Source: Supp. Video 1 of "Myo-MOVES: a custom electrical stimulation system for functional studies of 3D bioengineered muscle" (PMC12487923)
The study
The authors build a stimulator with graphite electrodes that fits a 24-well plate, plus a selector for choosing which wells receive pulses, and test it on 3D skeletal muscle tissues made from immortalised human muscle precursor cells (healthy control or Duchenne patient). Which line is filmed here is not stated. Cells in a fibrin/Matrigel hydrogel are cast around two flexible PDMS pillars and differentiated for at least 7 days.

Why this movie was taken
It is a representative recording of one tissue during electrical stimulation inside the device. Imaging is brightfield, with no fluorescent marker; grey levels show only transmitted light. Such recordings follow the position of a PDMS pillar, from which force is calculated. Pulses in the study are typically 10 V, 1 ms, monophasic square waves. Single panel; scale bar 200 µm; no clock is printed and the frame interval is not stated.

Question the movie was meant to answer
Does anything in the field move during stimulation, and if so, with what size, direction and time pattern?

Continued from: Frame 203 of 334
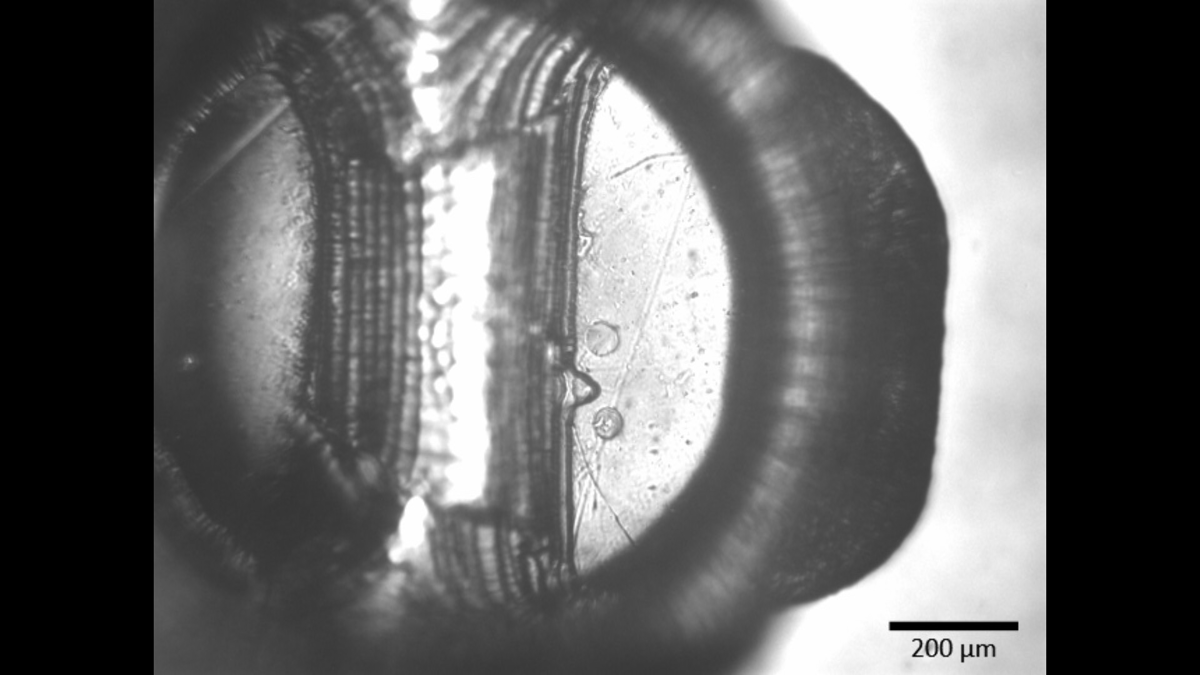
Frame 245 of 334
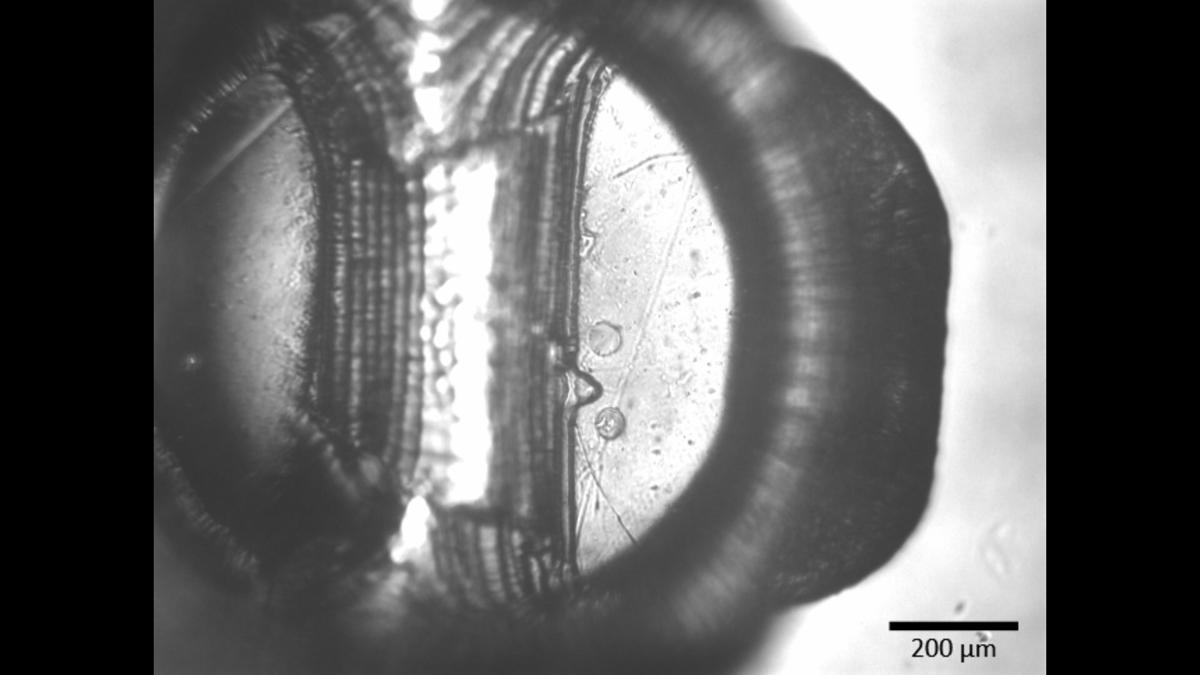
The muscle tissue is still contracted, but it is losing tension more slowly. The tissue's outer border and the specks on the pillar creep together by about 3.6 µm toward rest over 42 frames, the inner border by nearly 3 µm, with no jump or visible twitch ripple. The pillar has now recovered about 56% of its peak excursion, so a little under half of the active displacement remains.

Four equal intervals now run from about 5.8 µm down to 3.6 µm, while the loss stays at 15–16% of what remained at the start of each. The decline thus follows a nearly exponential course rather than levelling off at a plateau. If only the most fatigable myotubes had failed and a resistant group remained, the proportional loss should have begun to fall; it has not. Probably the contracting population as a whole is weakening, through poorer excitation, less calcium release or weaker cross-bridges. Matrix creep would decelerate in a similar way and could contribute. A fast recoil would still be the clearest sign that stimulation had continued until then.

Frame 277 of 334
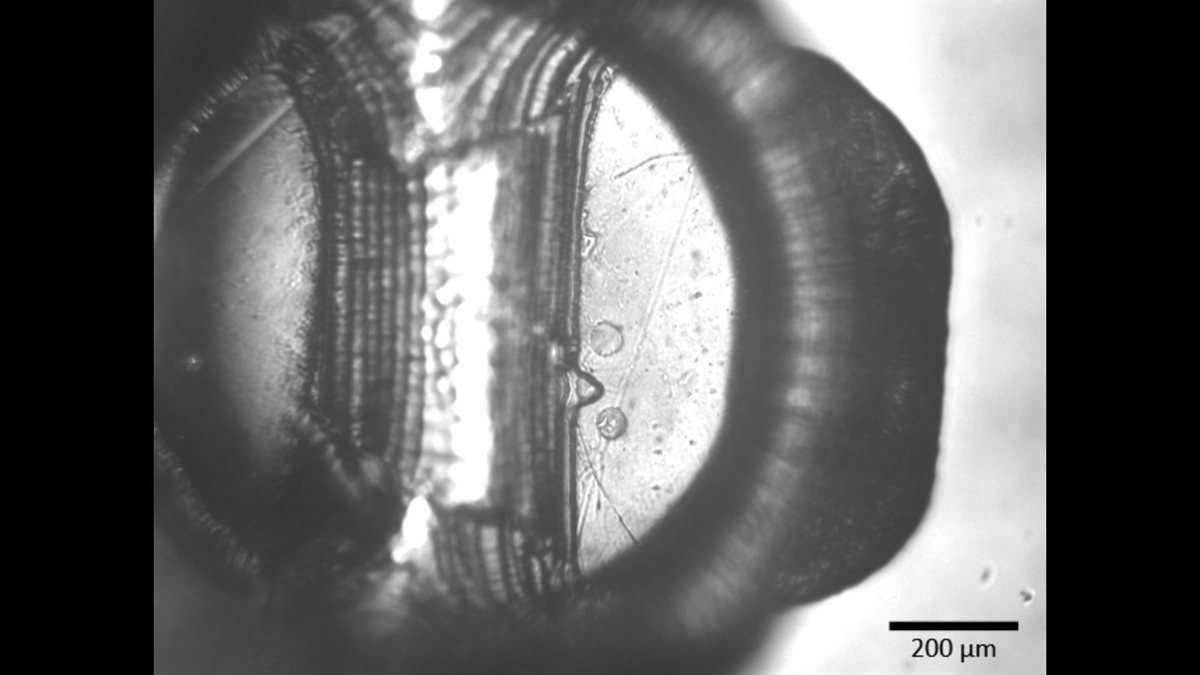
The muscle tissue is still contracted and still yielding slowly. The tissue's outer border and the specks on the pillar creep together by about 2 µm toward rest over 32 frames, without a jump or visible twitch ripple. About 60% of the peak excursion has now been recovered, so roughly 40% of the active displacement remains.

The pace has fallen to less than 0.07 µm per frame, from about 0.09 over the last interval, but allowing for the shorter interval the tissue still loses nearly the same share of what remains, about 11%. At most this hints at a slight levelling. The remaining force is probably still held by myotubes that release enough calcium at each pulse for myosin to oppose the PDMS recoil. A passive slow tail of relaxation would be hard to reconcile with so much tension persisting, since this tissue relaxes within a few frames after a 1 Hz twitch. No fast recoil has appeared, so pulses are probably continuing.

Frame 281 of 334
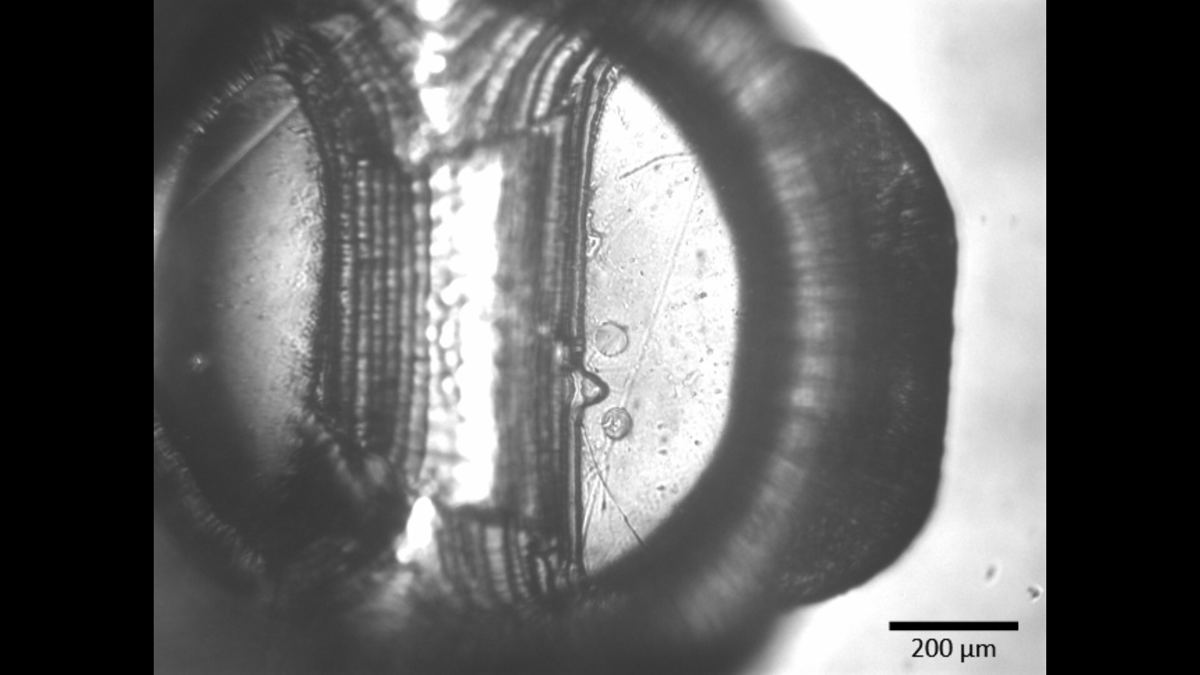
The muscle tissue is now relaxing, and the bent PDMS pillar is springing back toward rest. The tissue's outer border and the specks on the pillar move together by about 8 µm in four frames, the inner border by about 7 µm. The steps run about 1, 2, 3 and 2 µm, against less than 0.1 µm per frame before. About a fifth of the peak excursion remains.

This abrupt change is the recoil awaited in earlier notes. It makes it likely that pulses maintained the contraction until about now, so the long sag was mainly a declining tetanus rather than a slow relaxation after stimulation had ended. The release begins 250 frames after the pull began. In the companion 1 Hz recording, twitches of this tissue start exactly 25 frames apart, so if both were filmed at the same rate this was a train of about 10 s.

With calcium release stopped, the sarcoplasmic reticulum is probably clearing calcium, thin filaments switch off and cross-bridges detach. The gradual start suggests tension lingers while calcium falls. The recoil is slower than the contraction's fastest step, yet it removes half the remaining displacement in about as few frames as a 1 Hz twitch takes to lose half, so the weakened tissue has not become clearly slower to relax.

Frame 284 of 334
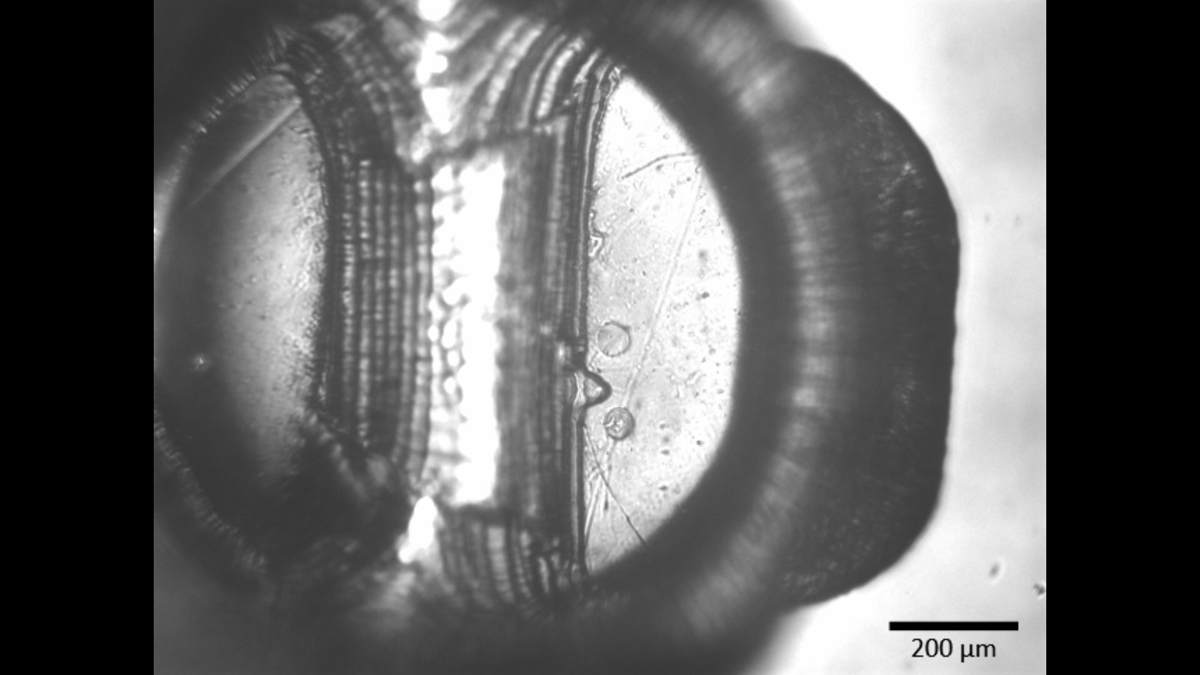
The muscle tissue is still relaxing, but its release is slowing as it nears rest. The tissue's inner and outer borders and the specks on the pillar return together by another 3–4 µm over three frames, in steps of about 1.5, 1.4 and 0.7 µm, against roughly 2 µm per frame before. About 12% of the peak excursion remains.

Relaxation thus began gradually, sped up and is now tailing off. As the PDMS straightens, its recoil weakens, while the last attached cross-bridges detach and the sarcoplasmic reticulum probably removes the remaining calcium. Viscous drag in the fibrin/Matrigel would slow the final return as well, and pillar position alone cannot separate these contributions.

No renewed pull interrupts the return, which supports the view that effective stimulation has stopped and fits the end of a tetanus. Whether the pillar fully regains its starting position will show if any residual tension or lasting matrix change remains.

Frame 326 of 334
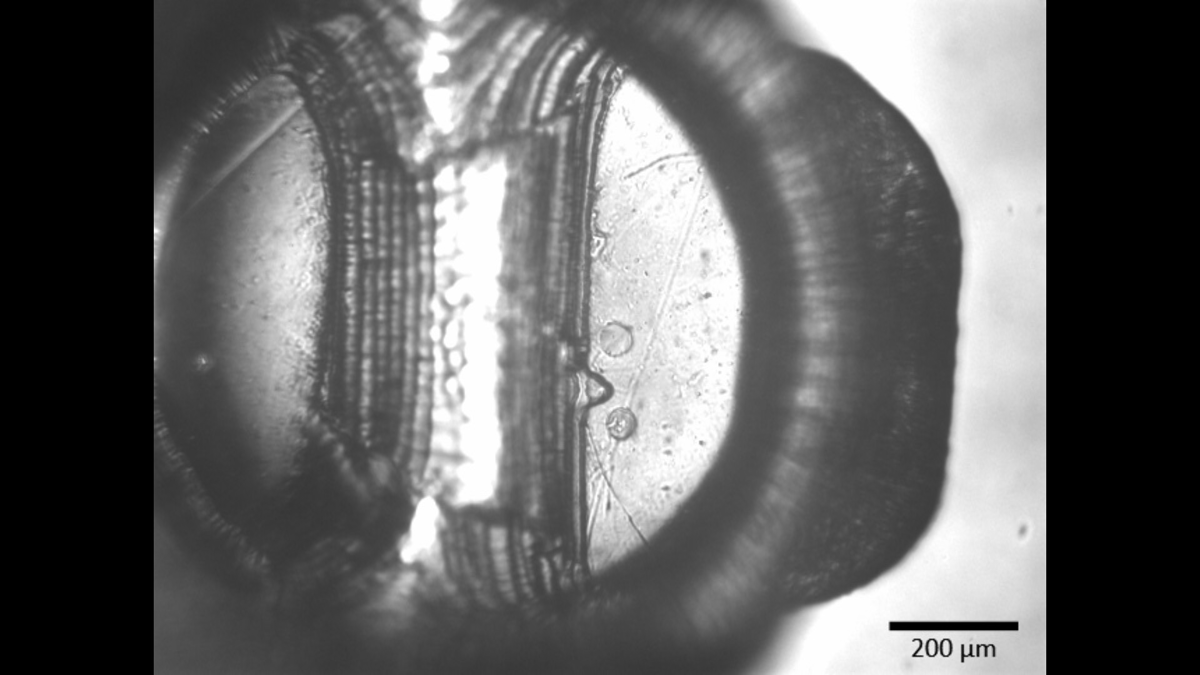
The muscle tissue has almost finished relaxing, with the PDMS pillar back close to where it began. The tissue's outer border and the specks on the pillar return together by about 3.7 µm over 42 frames. More than half of this comes in the first eleven frames, followed by a slow creep of about 1.4 µm that becomes ever slower. About 1.7 µm, or 4% of the peak excursion, remains. That offset is small but real, so a trace of tension or of unrecovered matrix strain persists.

The myotubes have probably cleared most of their released calcium, so few cross-bridges stay attached. Resting cell traction and matrix tension again balance the pillar, and viscous drag in the gel could explain the final creep.

This near-complete return makes irreversible matrix creep an unlikely main cause of the earlier sag and favours declining active force, although recoverable viscoelastic creep could have contributed. No new contraction occurs in any frame of this interval. One sustained pull followed by rest fits a single tetanic train, probably 50 Hz.

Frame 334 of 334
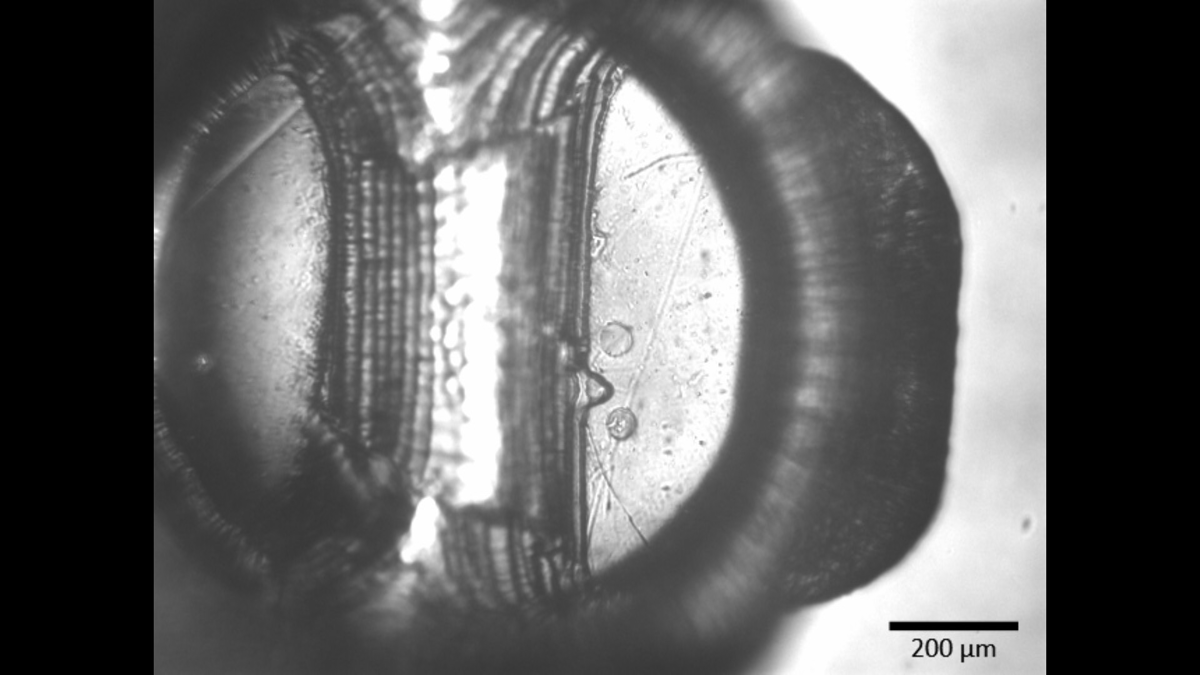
The muscle tissue stays essentially at rest, with no new contraction. The specks on the pillar, the tissue's borders and the texture within it shift by less than 0.2 µm through all eight frame steps, a faint continuation of the slow return; loose particles in the medium drift separately, which reflects fluid motion rather than muscle force. About 1.5 µm, 3–4% of the peak excursion, has still not been recovered. Resting cell traction and matrix tension again nearly balance the PDMS, calcium in the myotubes is probably back near its resting level, and few cross-bridges stay attached.

The whole record shows one contraction: a pull of about 43 µm that reached 90% of its peak in six frames, a long sag to about 40% of that, then a quick release. The companion recording of the same tissue shows ten separate 1 Hz twitches of 23–26 µm. This movie is therefore almost certainly the 50 Hz tetanus, with force fading during stimulation. The pulses themselves are unseen, and fading alone cannot tell healthy from Duchenne muscle.

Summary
This engineered human muscle reports its force by bending a flexible PDMS pillar. Pulses presumably depolarise the myotubes, calcium leaves the sarcoplasmic reticulum, and myosin pulls on actin until PDMS recoil balances it. The tissue rested through frame 27, with only passive tension on the pillar. It then contracted: the pillar moved about 21 µm in two frame steps, 37–38 µm by frame 32, and peaked at about 43.5 µm near frame 41. The tissue held this only until about frame 50, then lost tension in a smooth, nearly exponential sag: 88% of the peak displacement remained at frame 77, 63% at frame 161 and 39% at frame 277. Declining calcium release, failing excitation or weaker cross-bridges probably caused the sag, possibly with recoverable matrix creep. From frame 278 the tissue relaxed, and by frame 284 only about 12% remained, probably because pulses stopped and calcium was cleared. A slow tail left about 1.5 µm, 3–4% of peak, at frame 334. No frame interval is given, but a companion recording of the same tissue shows 1 Hz twitches every 25 frames. If both were filmed at the same rate, about 25 frames per second, the contraction lasted about 10 s and its rise to 90% about a quarter of a second.

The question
Yes, the tissue moves, and the movie answers clearly for size, direction and pattern. Tissue and pillar travel together about 43 µm away from the tissue's free end, presumably toward the opposite pillar; out-of-focus flanks move less, as expected if the pillar bends. Frames 1 and 32 show the pull, frames 161 and 277 the sagging hold, and frame 334 the return. The pattern is one sustained contraction with a quick rise, slow decline and quick release, without ripple. The companion recording shows ten separate twitches of 23–26 µm, so it is the 1 Hz video and this one is almost certainly the 50 Hz tetanus (Video 2), not Video 1. Pulse timing is unseen in this movie, but a pull lasting 250 frames, equal to ten of the companion's 1 Hz periods, strongly suggests a timed stimulus train. Absolute force needs the pillar's stiffness.

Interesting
1. The contracted tissue loses about 60% of its peak displacement before release, at a nearly constant 15–16% of the remainder per 42 frames, with no clear floor. Its 1 Hz twitches fade only from 26 to 23 µm over ten pulses. This could mean fatigue, failed excitation or weakening calcium release. The sag is certain, its cause is not. Calcium imaging alongside pillar tracking, repeated trains after different rests, and passive stretch-hold tests for creep would separate these.

2. The fastest pull, about 15 µm per frame, is far faster than the fastest release, about 3 µm per frame. The same asymmetry appears in the 1 Hz twitches, and both kinds of contraction lose half their displacement in about four or five frames. The release rate therefore seems to belong to the tissue rather than to the long tetanus. Slow calcium reuptake in immature myotubes could explain it, as could a viscous matrix. Partial SERCA inhibition should slow release if reuptake limits it; passive recoil of non-contracting tissue would measure viscosity.

3. The tetanus bends the pillar only about 1.7 times as far as the largest 1 Hz twitch, whereas other engineered human muscle has averaged a tetanus-to-twitch force ratio of about 3.5 [PMC4337710]. If displacement is proportional to force, a single pulse may already activate much of this tissue, or the tetanus may be cut short by early fatigue. The displacement ratio is measured; the explanation is a guess. A series of stimulation frequencies in healthy and Duchenne tissues would test it.

